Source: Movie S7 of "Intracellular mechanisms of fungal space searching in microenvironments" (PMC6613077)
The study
The authors grow the filamentous fungus Neurospora crassa in transparent PDMS microfluidic structures with chambers, channels, walls and corners. They film living hyphae by laser-scanning confocal microscopy to ask how geometrical constraints affect growth, branching and the structures inside the hypha.

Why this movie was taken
It belongs to the experiments on hyphae meeting fixed PDMS walls. One hypha is filmed in a single fluorescence panel, in contact with a horizontal wall and on to the wall's corner. It is loaded with the dye FM4-64 (pseudocoloured red), used here as a marker for the Spitzenkörper, an assembly of vesicles at the growing tip. The paper calls the branch on the left a daughter hypha. The strain used in the study also carries GFP-tagged microtubules, but no green channel is shown here. Frames are 17.9 s apart, 67 frames in all; no clock is printed. Scale bar 5 µm. The first and last frames show different parts of the wall, so the field of view may have been moved during filming.

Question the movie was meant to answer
What happens to the growth direction, the shape of the tip and the position of the Spitzenkörper while the hypha touches the wall, and at the wall's end?

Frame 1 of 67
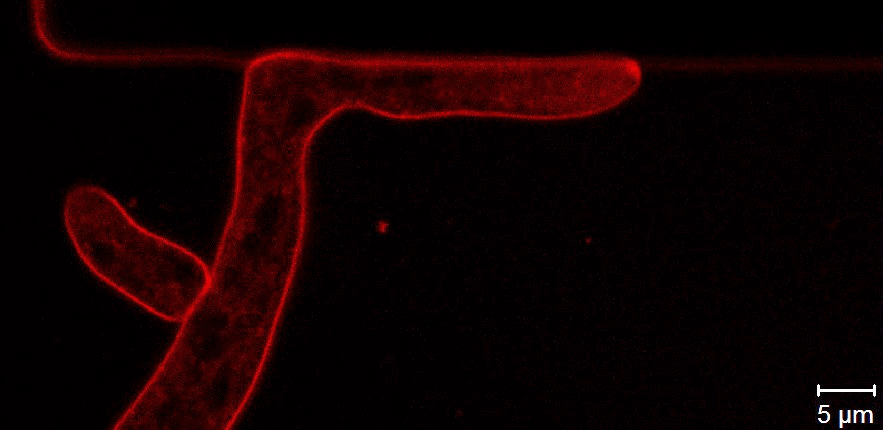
A Neurospora hypha grows only at its apex: turgor pushes out a soft tip while motors carry secretory vesicles along microtubules and actin to the Spitzenkörper, which passes them on for fusion with the apical membrane. In other work, the position of this vesicle cluster predicts where new membrane and wall are added, and so where the hypha heads. FM4-64 enters from the plasma membrane by endocytosis and reaches the Spitzenkörper, so here it reports both the cell outline and the vesicle supply. The dark patches in the older cytoplasm are probably organelles that exclude the dye, such as nuclei.

The experiment asks whether a solid obstacle resets this steering system or merely deflects it. The older tube records the approach: it ran toward the PDMS wall at about 60°, steepened to almost 90° over the last 15 µm or so, and then bent nearly at a right angle, so that about 30 µm now lies flat along the surface. Any later return must be judged against both of those headings. The apex is lopsided: the strongest FM4-64 signal sits at the wall-side edge of the tip, while the free side slopes back. This suggests that the Spitzenkörper still points toward the wall, perhaps keeping an earlier heading, although dye adsorbed on the PDMS may add some brightness there. Further back, a short daughter hypha, outlined by its own membrane, adjoins the parent.

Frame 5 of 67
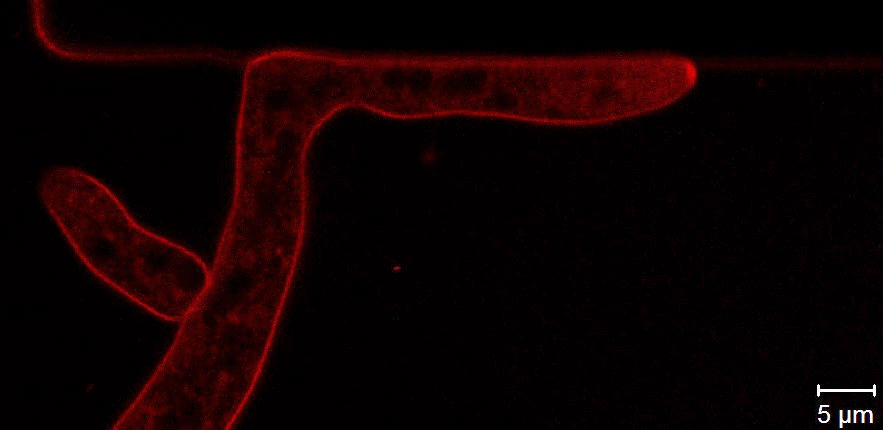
The hypha keeps extending along the wall at full pace, adding about 5 µm in 72 s (roughly 4 µm/min), while its elbow and older flanks hold their shape, as expected if only the apex has yielding wall. The FM4-64-labelled Spitzenkörper advances with the apex and stays next to the PDMS throughout. Dye adsorbed on the wall would not travel this way, so the earlier caveat about it weakens. The off-centre vesicle supply probably explains the lopsided tip: the wall-side edge leads, while the free side curves back to its full width several micrometres behind. The hypha thus seems to slide along the obstacle while still steering into it.

Dark, dye-excluding organelles have moved into the part along the wall, but the region behind the apex remains largely free of them, which fits a vesicle-rich apical zone. The daughter hypha also elongates, by about 2 µm; its blurred apex shows no clear Spitzenkörper, perhaps because it is leaving the focal plane.

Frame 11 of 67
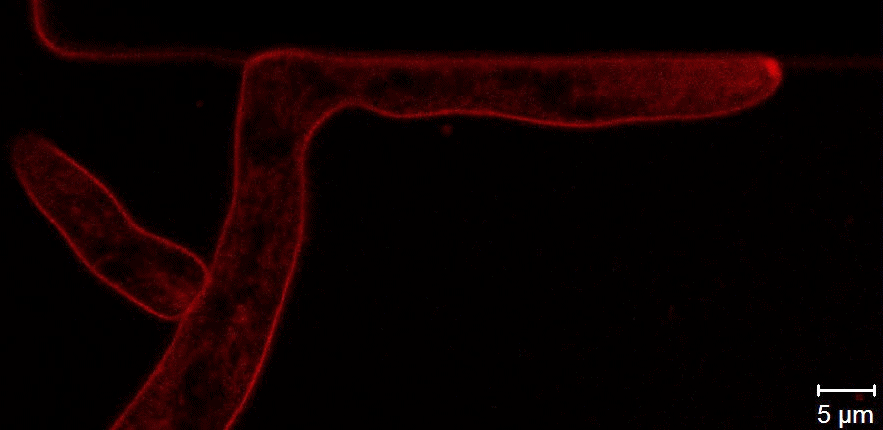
The hypha keeps its course without easing off the wall: it adds nearly 8 µm in 107 s, just over 4 µm/min, so sliding along PDMS costs it no visible speed. The Spitzenkörper fluctuates between a crescent across the wall-side front of the apex and a more compact spot at its corner, without settling into either, but it always stays on the wall side as the tip advances. New membrane is thus probably still delivered toward the obstacle, while the wall forces the resulting extension sideways. A hypha that had reset its heading along the wall should instead have recentred this cluster, unless touch itself holds it aside: in Candida, contact draws the Spitzenkörper toward the obstacle (PMC4371639).

The foremost large dye-excluding organelles remain roughly 17 µm behind the apex, so they move up with it, carried by cytoplasmic flow, motors or both; the dye alone cannot separate these.

The daughter hypha extends by about 4 µm, near 2 µm/min, and its tip tapers from blunt to narrower. It may be establishing more focused apical growth, although the out-of-focus tip still shows no distinct Spitzenkörper.

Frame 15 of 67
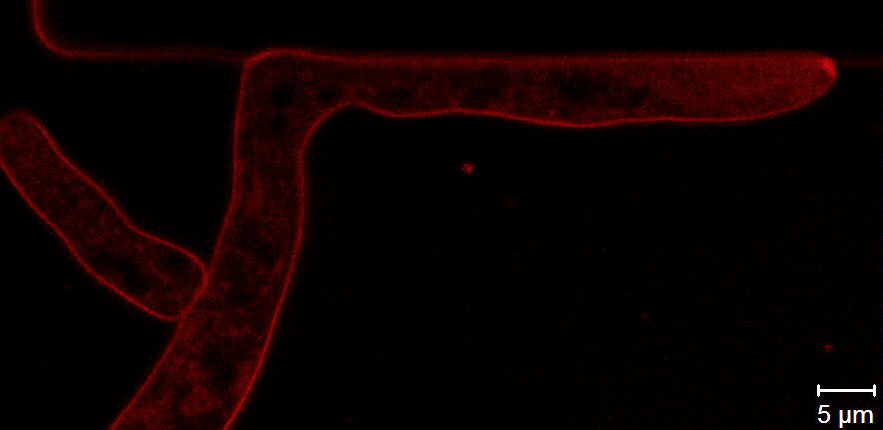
The hypha has settled into a steady state against the wall. Its apex adds nearly 5 µm in 72 s, still about 4 µm/min, and the Spitzenkörper stays at the wall-side corner throughout, changing only slightly in outline. The cluster has now travelled more than 15 µm along the PDMS since the start without recentring, which argues against a brief after-effect of the collision and favours something lasting, such as a retained heading. Attraction to the surface itself, or contact holding the cluster aside, could look the same; the end of the wall should help to separate them.

The newly formed tube keeps its width of roughly 6 µm, and the shallow undulations on its free flank stay where they formed, so that wall has already stiffened. Rounded dye-excluding organelles, possibly nuclei, now lie within the elbow, and the foremost group keeps its distance behind the apex: the sharp bend does not block cytoplasmic transport.

The daughter hypha grows on at about 2 µm/min and reaches the edge of the field, which cuts off part of its tip, so its apex shape can no longer be judged.

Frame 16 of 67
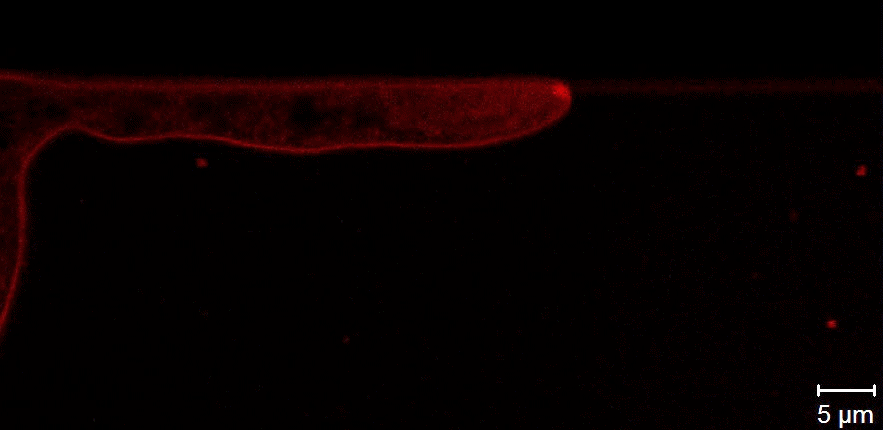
The hypha simply continues its steady slide. The stage was moved between these two frames, so the apparent jump is not growth. Measured against the fixed elbow and the undulations of its free flank, the apex gained only about 1 µm in 17.9 s, compatible with the earlier 4 µm/min given the measuring error. Those undulations keep their spacing, again placing all extension at the tip.

The Spitzenkörper remains a compact FM4-64 spot at the wall-side corner, and the free side still slopes back, so vesicle supply is probably still biased toward the PDMS. The cytoplasm just behind the apex stays finely and evenly labelled, with the large dye-excluding organelles held further back.

The new view shows unbroken wall for at least 27 µm ahead, so at this pace the hypha has roughly seven minutes or more of contact left before any corner can test retained heading against surface attraction. The daughter hypha is out of view and can no longer be followed.

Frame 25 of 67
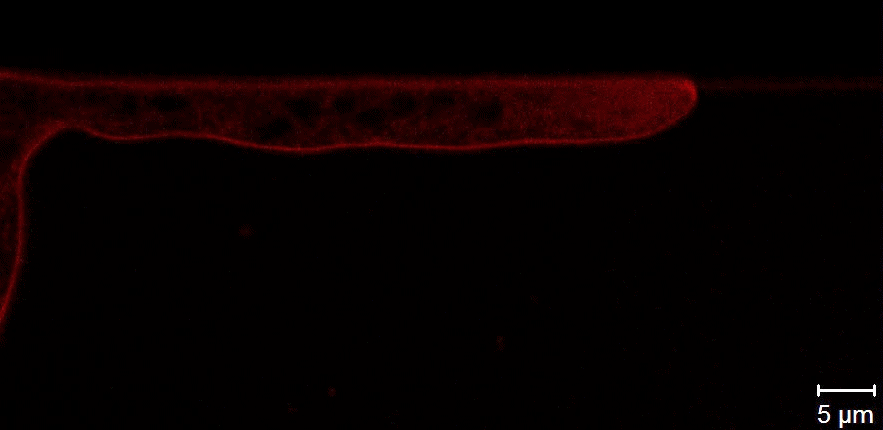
The hypha is still sliding under steady tip growth: its apex gains about 11 µm in 161 s, again close to 4 µm/min, while the elbow and older undulations stay put. The Spitzenkörper keeps to the wall-side front corner, shifting only between a compact spot and a short crescent. In the last 36 s it fades by about a quarter, whereas the flank membrane and the dye on the PDMS hardly change. Bleaching therefore does not explain the drop; the tip may be slipping out of the focal plane, or the vesicle cluster may be loosening, although extension does not slow.

The free side of the apex now looks fuller, curving away only about 5 µm behind the tip instead of sloping over some 9 µm. Newly delivered wall material may briefly be spreading further toward the free side without the vesicle centre moving; since this is clear only at the end, it may not last.

More dye-excluding organelles have come forward into the tube, but the foremost large ones remain roughly 17–20 µm behind the apex, so forward transport keeps pace with growth and preserves the apical zone.

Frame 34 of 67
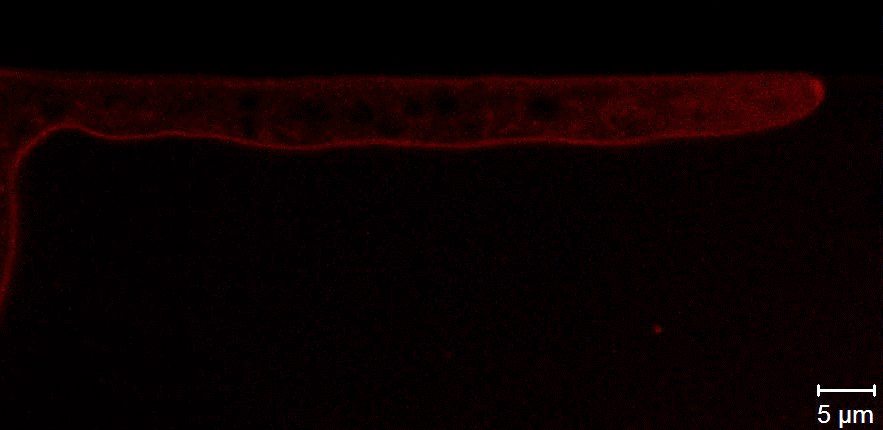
The hypha keeps sliding along the PDMS at about 4 µm/min (11 µm in 161 s), but its apex grows slimmer. The free side now tapers over some 15 µm, so the fuller apex seen at frame 25 was temporary. In other work, tube width depends on how vesicle supply is spread relative to tip advance; here delivery is probably focused more narrowly near the wall.

The Spitzenkörper first sinks almost to the brightness of the cytoplasm for about a minute, then reappears as a compact crescent about 1 µm from the PDMS. Bleaching cannot explain this, since the flank membrane and wall dye stayed bright while it faded. Its return coincides with a focal shift, when the wall dye dims by half, so the cluster had probably left the imaged plane; a real, temporary loosening is not excluded. Steady extension throughout argues against halted supply. The cluster remains well off the tube's axis, so this is not clear recentring.

The foremost large dye-excluding organelles advanced only about 4 µm, falling from 18 to 25 µm behind the apex. Their transport thus no longer keeps pace with growth, and tip extension evidently does not require it.

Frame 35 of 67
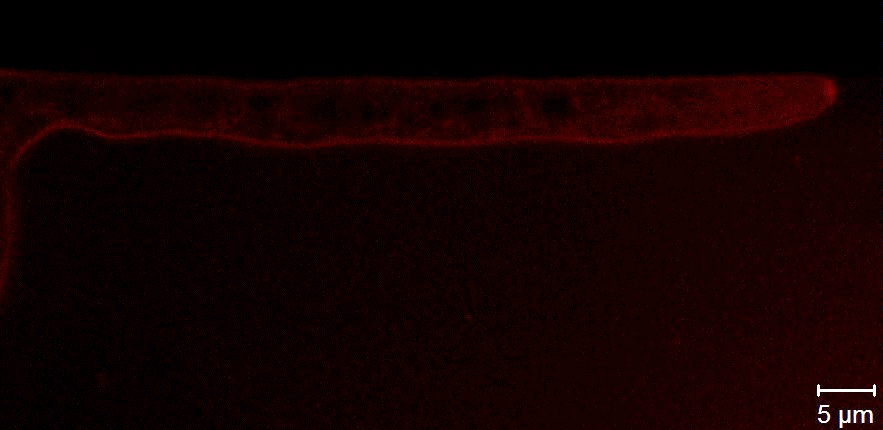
The hypha keeps its steady slide, adding about 1 µm in 17.9 s (still close to 4 µm/min) while the elbow holds its place. The Spitzenkörper remains a compact spot at the leading edge, a little over 1 µm from the PDMS, and the slim, one-sided taper persists, so vesicle delivery is probably still focused near the wall. The foremost large dye-excluding organelle moves forward by about 1.4 µm and stays roughly 25 µm behind the apex. The lag reported at frame 34 is thus not widening at this moment, which suggests that organelle transport comes in uneven steps.

The medium on the free side glows about three times more strongly, most of all ahead of and away from the hypha, while the PDMS stays dark. The hypha's membrane does not brighten, and the glow began faintly about a minute earlier, just as the old flank and the dye on the wall dimmed. A shift of the focal plane, perhaps toward a dye-coated surface, is therefore likelier than fresh FM4-64, so small changes in tip brightness or width here should not be read as changes in vesicle supply.

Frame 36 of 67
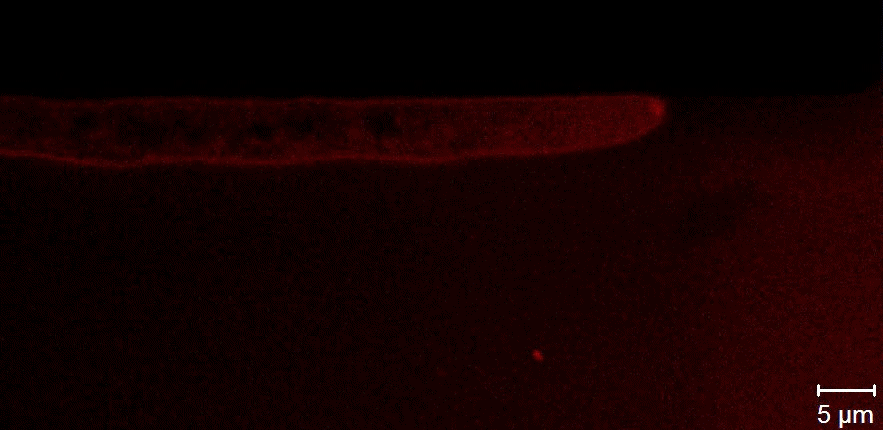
The hypha continues its slide, and the end of its obstacle is now in sight. The field was moved again, so the apex's apparent retreat is not growth; measured against the undulations of the stiffened free flank, the tip gained roughly 1 µm, in line with the earlier 4 µm/min. The Spitzenkörper stays close to the PDMS at the leading edge, about 1 µm from it, and the foremost large dye-excluding organelle remains some 25 µm behind the apex, so neither steering nor transport has visibly changed.

The wall turns away about 17 µm ahead. At this pace the tip should get there in roughly four minutes: a retained heading predicts a turn toward the freed side, while a heading reset along the wall predicts straight growth. Turning closely around the corner could also reflect surface attraction.

The medium glows still more strongly ahead of the hypha while its flank membrane loses contrast, which again fits a displaced focal plane rather than new dye uptake.

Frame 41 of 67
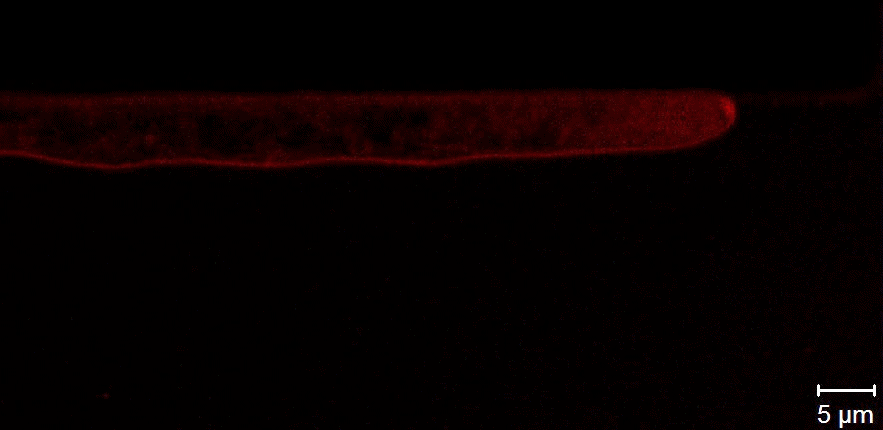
The hypha still slides along the PDMS under steady apical extension, adding about 6 µm in 90 s (just over 4 µm/min) and leaving roughly 12 µm, or three minutes, before the wall ends. The Spitzenkörper varies between a spot and a short crescent but stays in the wall-side part of the front, so vesicle delivery is still biased toward the wall; this is not recentring.

The apex looks blunter and the tube 5 µm behind it slightly wider, but most of this change appears in one step as the glow in the medium fades and the flank membrane begins to sharpen. Returning focus therefore explains much of it, and neither the fuller outline nor the brighter apex can be read as more vesicles or a wider spread of them.

The large dye-excluding organelles advance less than the tip and now trail by nearly 30 µm, so their lag is growing again without slowing extension.

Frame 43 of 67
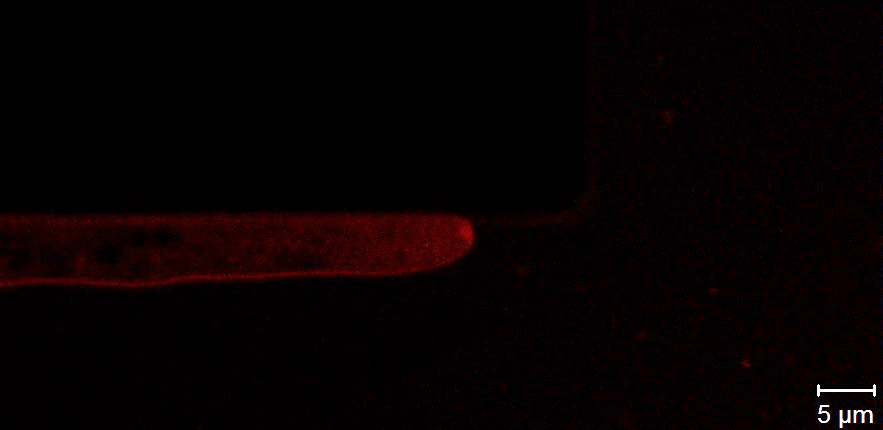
The hypha still presses along the PDMS at unchanged speed. The field was moved twice here, so the tip's apparent retreat is not growth; measured against the wall's end, the apex gains just over 2 µm in 36 s, again near 4 µm/min.

The Spitzenkörper, a short crescent, draws into a more compact spot about 1.5 µm from the PDMS in a tube just over 5 µm wide. That is perhaps slightly further from the wall than before, but within the frame-to-frame variation and still off-axis, so vesicle delivery probably remains biased toward the obstacle.

Dye-excluding organelles catch up: the foremost large ones now trail by about 27 µm rather than 30, and a smaller dark body lies along the free flank about 14 µm behind the apex. The growing lag noted at frame 41 was thus temporary, supporting uneven transport.

The wall begins to curve away about 7 µm ahead, so contact may start to loosen within two minutes.

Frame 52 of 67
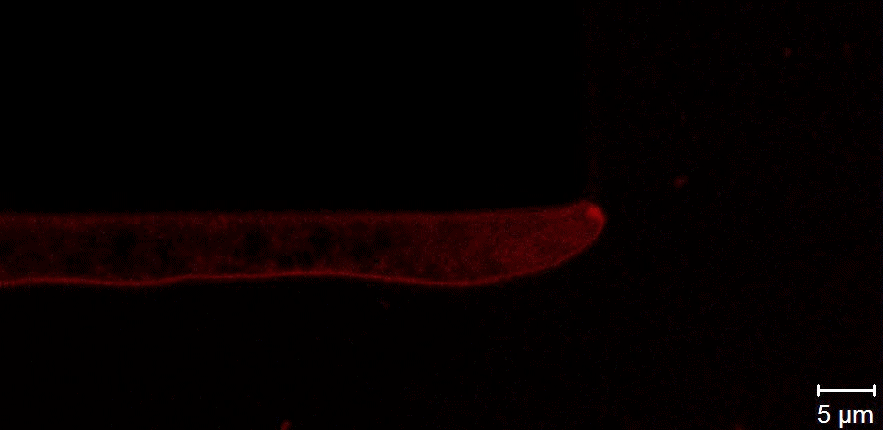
The hypha has reached the end of its obstacle and begins to turn toward the freed side without slowing: the apex adds about 11.5 µm in 161 s (just over 4 µm/min). As the PDMS curves away, the wall-side margin follows it upward by about 1 µm, and the free side tapers obliquely over some 12 µm, behind a fuller stretch of tube about 6 µm wide.

The Spitzenkörper leads this turn. It lay about 1.5 µm from the wall, but now sits at the extreme wall-side corner of the tip, so the slight outward shift suggested at frame 43 was only variation. Vesicle delivery is thus probably still aimed into the obstacle, and extension swings that way once resistance falls. This weakens the idea of a reset heading, but retained heading and surface following still agree while the tip hugs the corner.

Large dye-excluding organelles now trail by only about 19 µm, and smaller dark bodies briefly come within several micrometres of the apex, so the organelle-poor zone is not strictly closed.

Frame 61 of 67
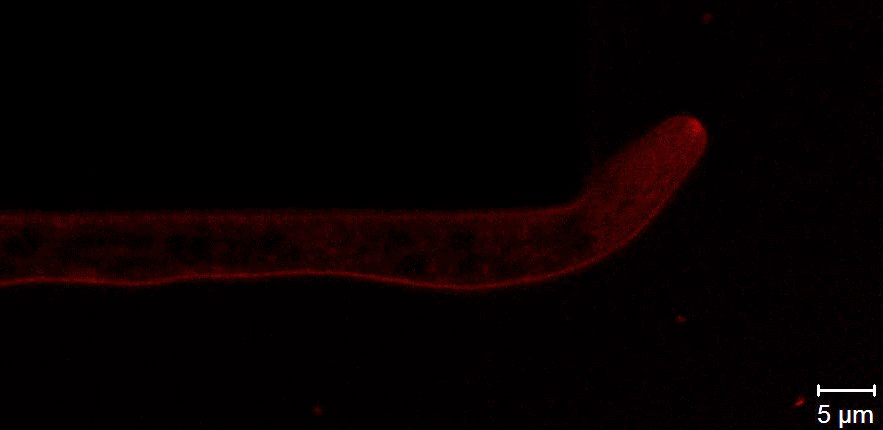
The hypha has broken free of its obstacle: it swings to about 45° toward the side freed by the corner, then grows almost straight on this oblique course. The turn takes roughly 70–90 s and costs no visible speed, since the apex adds about 12 µm in 161 s (about 4.4 µm/min).

The Spitzenkörper starts at the wall-side corner of the tip and leads the turn. As the apex swings round into a symmetrical dome, the cluster comes to lie near its centre. With the obstacle gone, vesicle delivery and extension probably share one axis again.

The tip ends about 10 µm from the side wall instead of following it, which weakens surface attraction. Its course lies within about 20° of the roughly 60° approach of the older tube, although it recovers only half of the near-perpendicular stretch just before contact. In Candida, most hyphae likewise leave an obstacle within 20° of their approach (PMC4371639). This supports a retained heading, but recentring on release would also fit a Spitzenkörper held aside only while the wall is touched.

Large dye-excluding organelles reach the bend, trailing the apex by about 15 µm, so transport follows into the new segment.

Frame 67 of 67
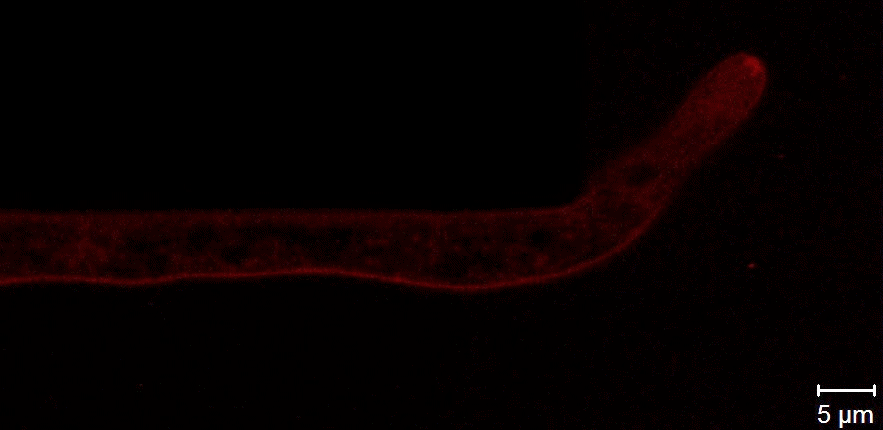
The hypha now grows freely on a fixed oblique course, with no second turn. The apex adds about 7.6 µm in 107 s (4.2–4.3 µm/min) at roughly 45° to the old wall, ending about 15 µm from the side wall. This further weakens surface attraction. The course neither steepens toward the near-perpendicular stretch before contact nor bends back, so the hypha has settled within about 20° of its older approach; the new tube axis may now help to hold it there.

The Spitzenkörper stays near the centre of the rounded apex, with small shifts to either side and changes in brightness that do not deflect growth. Centred vesicle delivery thus accompanies straight extension, whereas the off-centre cluster accompanied sliding. The newest tube is slimmer, about 5 µm across against 6 µm or more just past the corner. The apex itself is about as wide as it was along the wall, but its flanks now run parallel within a few micrometres instead of widening over a long free-side taper, as a centred supply would predict.

A large dye-excluding organelle, possibly a nucleus or vacuole, passes the bend, comes within about 12 µm of the apex, then nearly halts and trails by 14 µm, again showing uneven transport. In Neurospora generally, nuclei begin about 12 µm behind the tip (PMC5133687).

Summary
A Neurospora hypha extends only at its apex, where turgor pushes out soft wall and the Spitzenkörper supplies vesicles; the older tube has stiffened and keeps its shape. The movie opens after the collision. The older tube approached the PDMS at about 60°, steepened to nearly 90° just before contact, then bent so that about 30 µm lies along the wall. For roughly 15 min the apex slides along it at just over 4 µm/min. It is lopsided, its FM4-64-labelled Spitzenkörper stays near the wall-side front edge, and its taper and cluster shape fluctuate. At 12.5 min (frame 43) contact is nearly over. From about 15 min (frame 52) the tip follows the rounded corner, then turns to about 45° toward the freed side within 70–90 s, led by the Spitzenkörper. Until the end (19.7 min), the hypha grows straight away from both walls, with a rounded apex and a near-central Spitzenkörper. Off-centre delivery probably reflects a retained directional bias that the wall deflects mechanically.

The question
The movie answers it clearly for what happens and partly for why. During contact, growth is redirected along the wall without visible slowing, the apex is asymmetrical, and the Spitzenkörper is displaced toward the PDMS (frames 1–43). It is off-axis whenever it can be resolved; around frames 27–30 it nearly disappears from view while growth continues. At the wall's end the hypha turns toward the formerly blocked side, and the apex regains symmetry as the Spitzenkörper recentres (frames 52–67). This supports retained directionality over a reset heading or simple wall following. The new course lies within about 20° of the older tube's approach, but recovers only half of the near-perpendicular stretch just before contact, so how complete the return is depends on which heading counts as original. In Candida, contact itself draws the Spitzenkörper to the obstacle, and most hyphae resume within 20° of their approach (PMC4371639), so displacement by touch and directional memory may act together. The collision is not shown and this is one hypha, so the mechanism of memory remains open.

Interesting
1. The tube narrows from 6 µm or more to about 5 µm, not at release but about two minutes after the tip clears the corner, once the Spitzenkörper is centred; speed and apex width do not change. Off-centre delivery may let the free flank go on widening far behind the tip, whereas a centred supply ends widening early. The narrowing is fairly certain, its cause is not, and some may come from the tube leaving the focal plane; three-dimensional imaging before, during and after contact would test this.

2. Large dye-excluding organelles trail the apex by anything from about 12 to 30 µm, without matching changes in speed. Neurospora nuclei usually begin about 12 µm behind the tip (PMC5133687), so the larger distances may be temporary lags, and organelle transport only loosely coupled to extension. The varying distance is clear, their identity is not; nuclear and vacuolar markers, with and without microtubule disruption, would test this.

3. The daughter hypha grows at about half the parent's speed, its apex shows no distinct Spitzenkörper, and membrane signal crosses its base. It may receive limited supply through a septum or narrow junction. My confidence is low, because its tip is out of focus and the base may only be overlap; z-stacks with a septum marker and photobleaching across the junction would test this.

